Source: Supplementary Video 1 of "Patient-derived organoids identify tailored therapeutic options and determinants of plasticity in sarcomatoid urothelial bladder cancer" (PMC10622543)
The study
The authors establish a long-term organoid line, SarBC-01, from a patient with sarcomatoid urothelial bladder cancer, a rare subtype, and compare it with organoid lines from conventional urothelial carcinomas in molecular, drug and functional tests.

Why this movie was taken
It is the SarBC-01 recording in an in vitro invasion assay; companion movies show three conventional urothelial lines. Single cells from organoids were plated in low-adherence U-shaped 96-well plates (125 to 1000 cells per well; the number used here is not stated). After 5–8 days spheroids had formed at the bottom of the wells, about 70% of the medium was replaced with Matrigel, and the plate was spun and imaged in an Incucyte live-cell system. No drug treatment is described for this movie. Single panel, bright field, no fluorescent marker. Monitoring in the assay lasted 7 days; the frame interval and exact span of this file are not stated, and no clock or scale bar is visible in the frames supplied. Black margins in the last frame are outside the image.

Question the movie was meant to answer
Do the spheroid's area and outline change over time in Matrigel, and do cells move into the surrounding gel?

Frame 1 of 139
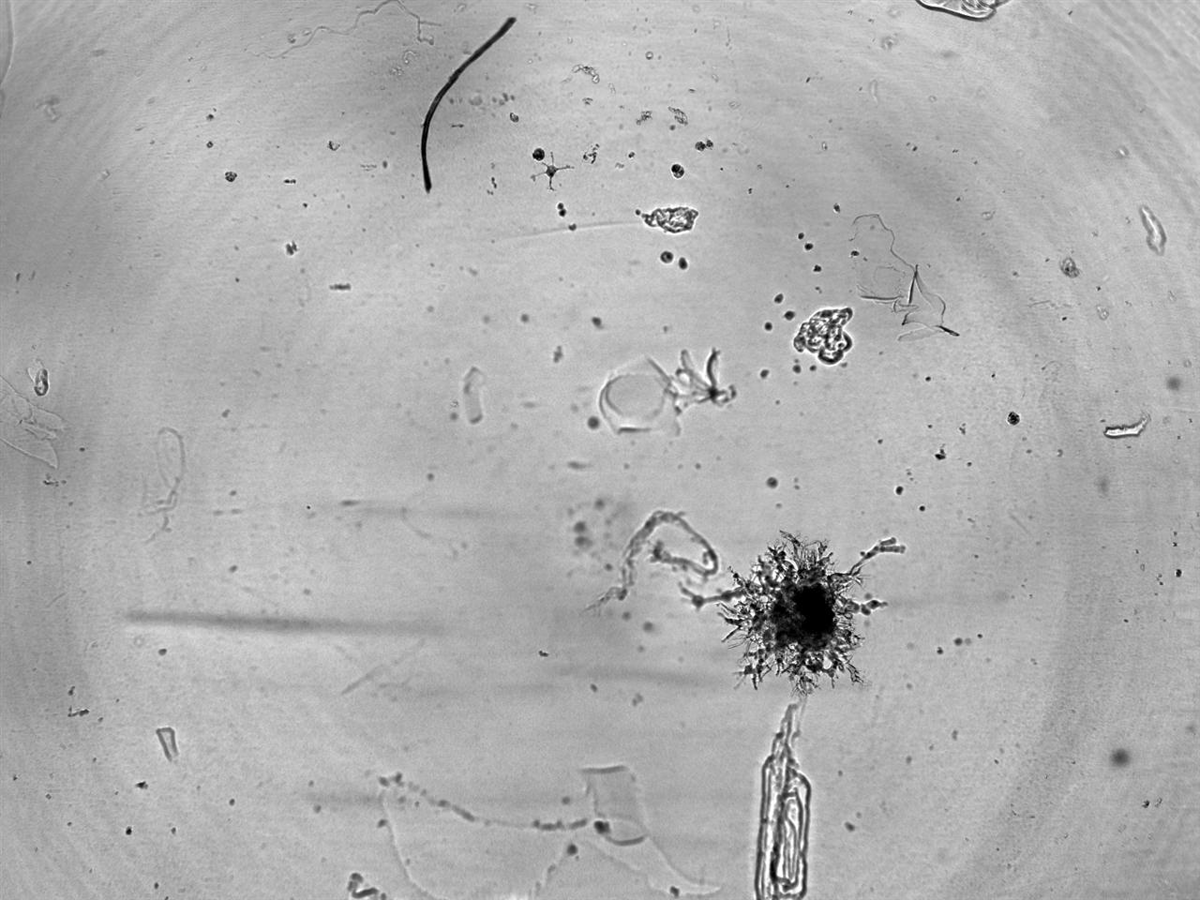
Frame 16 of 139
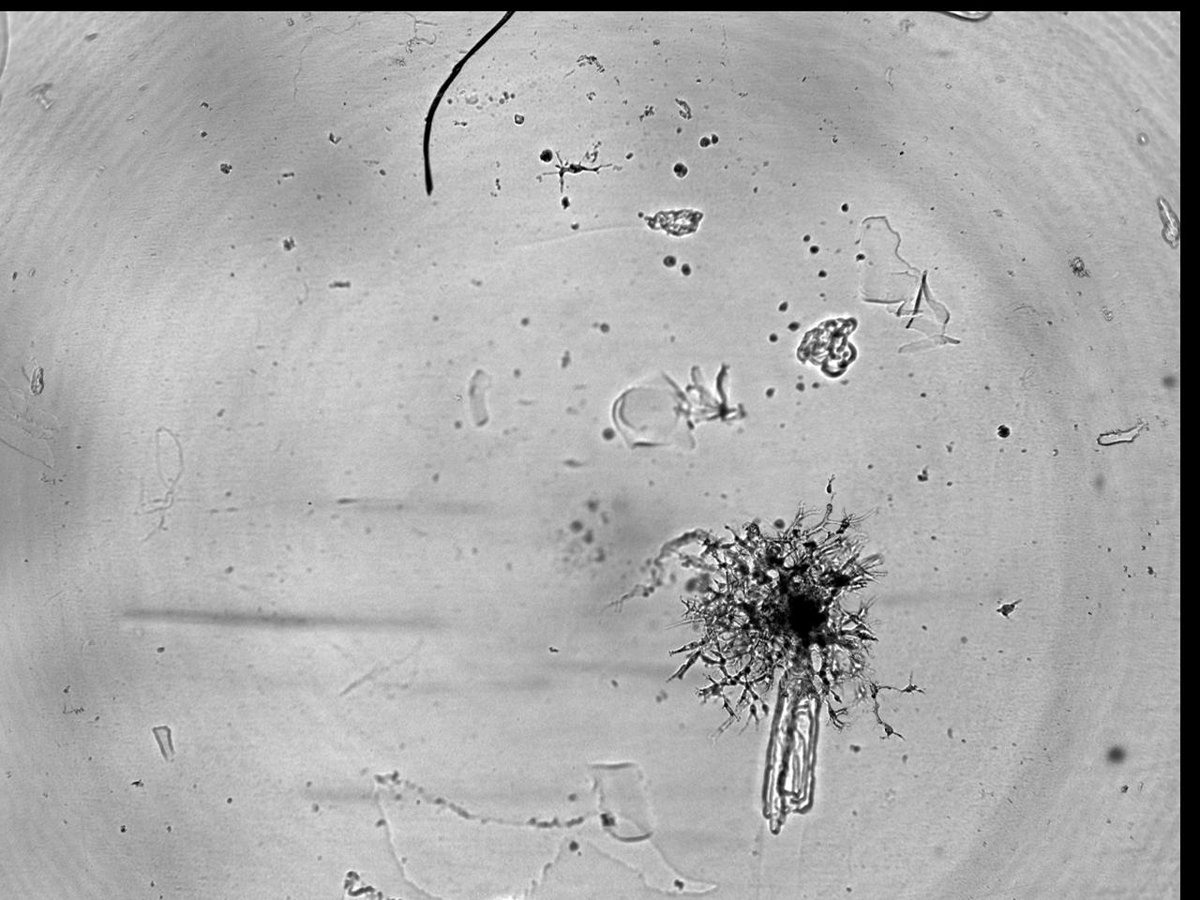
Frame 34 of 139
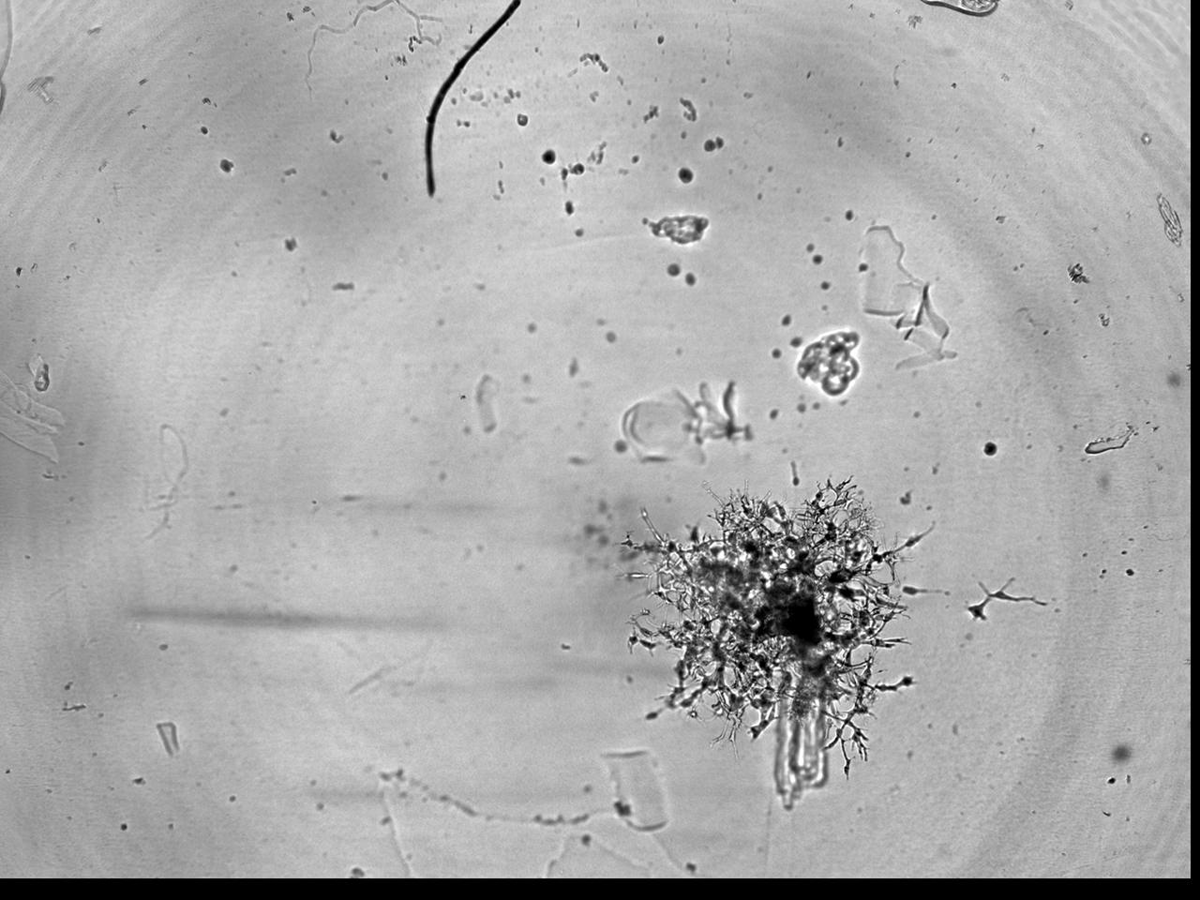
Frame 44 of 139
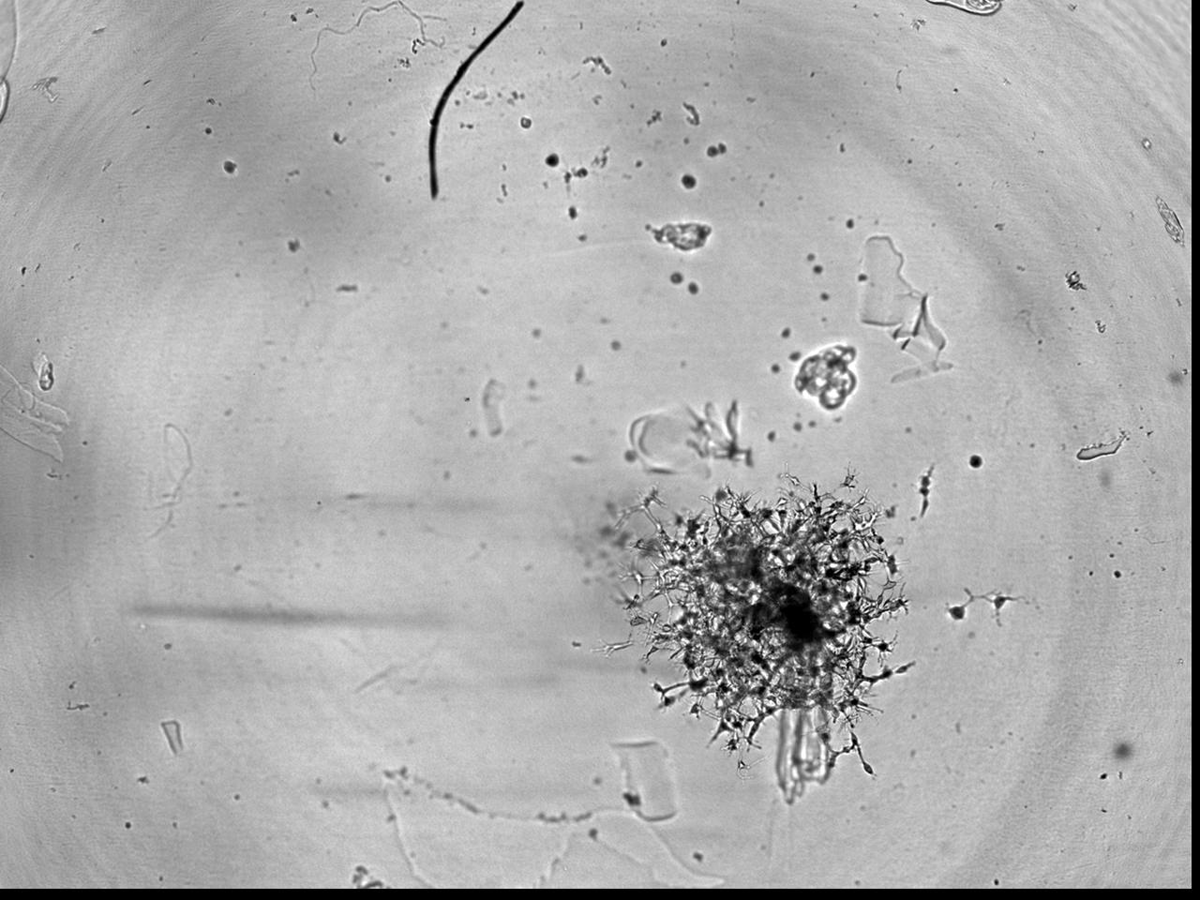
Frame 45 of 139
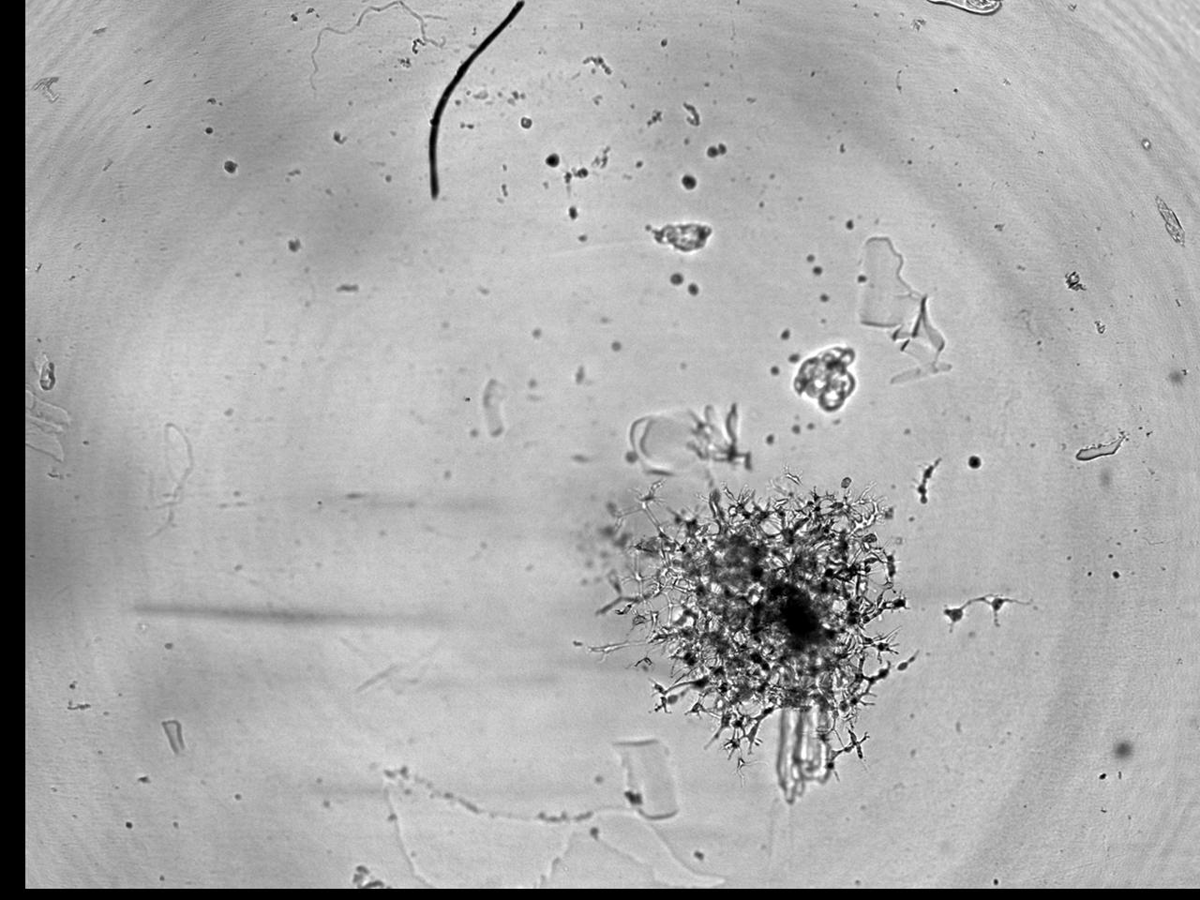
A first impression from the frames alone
Far-field gel displacement accelerates late, while the spheroid's projected area levels off. The gel keeps deforming, faster and faster, when the invasive front is slowing. Relative to marks that stay fixed to the well, I roughly estimate from the sheets that the distant curved fibre moves about 0.1 spheroid-diameter units per 35 frames up to frame 71, about 0.25 between frames 71 and 106, and over half a starting diameter between frames 106 and 138. Two dark particles still farther out show the same late acceleration. A particle close to the upper flank had already moved most of a starting diameter by frame 71. Near gel therefore moves early and far gel late, as if a traction field spreads outward, while mesh area grows only a few per cent after frame 115. Possible causes are cumulative traction from more cells, gel stiffening or alignment that transmits force farther, proteolytic softening, or release of the gel from the well wall. The notes report traction but not this uncoupling from area.

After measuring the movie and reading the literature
Tumour reels in distant gel as front stalls
In one well, a sarcomatoid bladder cancer spheroid drags distant Matrigel inward faster and faster, mostly in step with its own size, and because the gel slides in, the visible edge slows more than the cells' advance through the gel does.

First, what is missing or went against the reading. No force measurement, inhibitor or cell-free well exists, so traction as cause is untested. The late pattern, far gel speeding up while area levels off, is seen in 1 of 2 SarBC-01 movies without dexamethasone. In the DMSO movie gel also flows inward, but area keeps growing, mid-distance flow falls late, and inflow is not proportional to area.

In the main movie the motion is real. The file is stabilised on the moving material, so I measured against marks fixed to the well, which agree to a few pixels. The curved fibre moves 29 px by frame 71, 40 more by frame 106 and 76 more by 138, with no step. Gel closer in, or to the right, moves early and then holds its speed. Flow points at the spheroid from above and from the right until frame 122; the left is sparse and mixed late.

The levelling of area is weaker than it looks: the lower edge is cropped from about frame 106, the uncropped upper sector still gains 6% after frame 115, and the paper's averaged curve is still rising at the end.

The uncoupling mostly dissolves. About 400 px from the centre, inflow per spheroid cross-section is near-constant, in the plate frame and relative to the core after the first epoch. A larger mesh pulls proportionally faster, and displacement accumulates. At 540-640 px inflow per area rises 2.4-fold in the plate frame but only 1.4-fold relative to the core, so part of the apparent outward spread is the spheroid and gel sliding together. Slip along the wall remains a live rival.

The edge slows partly because gel comes in against it. In 3 of 3 sectors, using 18 marks overtaken after frame 70, the front crosses gel at 2.3-2.7 px/frame while its image speed is 0.5-1.0. An area score, the paper's readout, would understate late invasion in this well. Whether this holds in other wells was not tested.

Single-well controls fit a cell-driven pull: none with dexamethasone, almost none in UroBC-01, outward in UroBC-16; UroBC-22 was not testable.

The source passages and Figs 2 and 5 do not describe gel motion. The nearest known work is PMC13768457, where distant landmarks in a basement-membrane matrix move inward and one starts late. Collagen studies show monotonic inward pull with longer reach, and accelerating contraction in an inward-moving frame. What is left as new is the front measured in gel coordinates in Matrigel: a new case of a known kind.

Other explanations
(1) Gel slip or detachment with bulk translation: about 0.25, possibly in combination. For: core slides 105 px; upper-left tangential flow reaches -1.07 px/frame; far excess drops from 2.4- to 1.4-fold after removing core motion; right inflow stops. Against: inflow relative to the core still rises 0.54 to 2.05 px/frame at 540-640 px, with no step.
(2) Stabilisation artefact: <0.03; fixed marks agree within 9 px.
(3) Focus drift: <0.05; late blur shows z motion, but plate marks do not show the pattern.
(4) Lengthening frame interval: <0.05; no clock is visible, but it cannot explain a smooth 10-fold fibre rise with falling front speed or a changing far/near ratio.
(5) Cropping makes the area plateau: partly true of the whole mask, not of the uncropped upper sector.
(6) Dilution/decay of Y-27632, listed in the organoid medium, releasing contractility: about 0.1 as contributor, untested.
(7) Proteolytic softening (MMP1 among genes higher in DMSO cells, Fig. 5e): not separable from stiffening.

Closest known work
Nearest, PMC13768457 (opened, passages): MDA-MB-231 in a basement-membrane invasion matrix; landmarks move inward at >500 um and one starts only after about 50 h. Left as new here: inflow compared with spheroid size, and front speed in gel coordinates.
PMC4896628 (opened, passages): CT26 in collagen; contraction accelerates, peaks at about 30 h, then slows while invasion continues (reverse order); compares deformation with invasion area, suggests more cells or more force, and notes the reference frame of cells moves inward.
PMC7192581 (opened, passages): monotonically increasing inward displacement in collagen over 24 h; simulated decay exponent -2 to about -0.2 with pressure.
PMC10585335 (opened, passages): bead displacement against invasion in lung spheroids; more invasive line deforms less.
PMC11069407, PMC7854660, PMC4791242: search abstracts only.

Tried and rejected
My earlier statement that up to 40% of final far speed is translation was a hand estimate; measured core-relative tracking gives 2.05 against 2.50 px/frame, about 18%. Whole-mask area rejected for late growth (cropping, frame-1 crystal). Raw tracking of conventional lines replaced by motion relative to the median of outer tracks, which could hide a uniform shift. Only frames 138-139 are duplicates. Material front before frame 70 is usable in one sector only (n=13; others n=1 and 4). Not run: material front in the DMSO movie, UroBC-22 field. No microns or hours given: no scale or clock in the file.

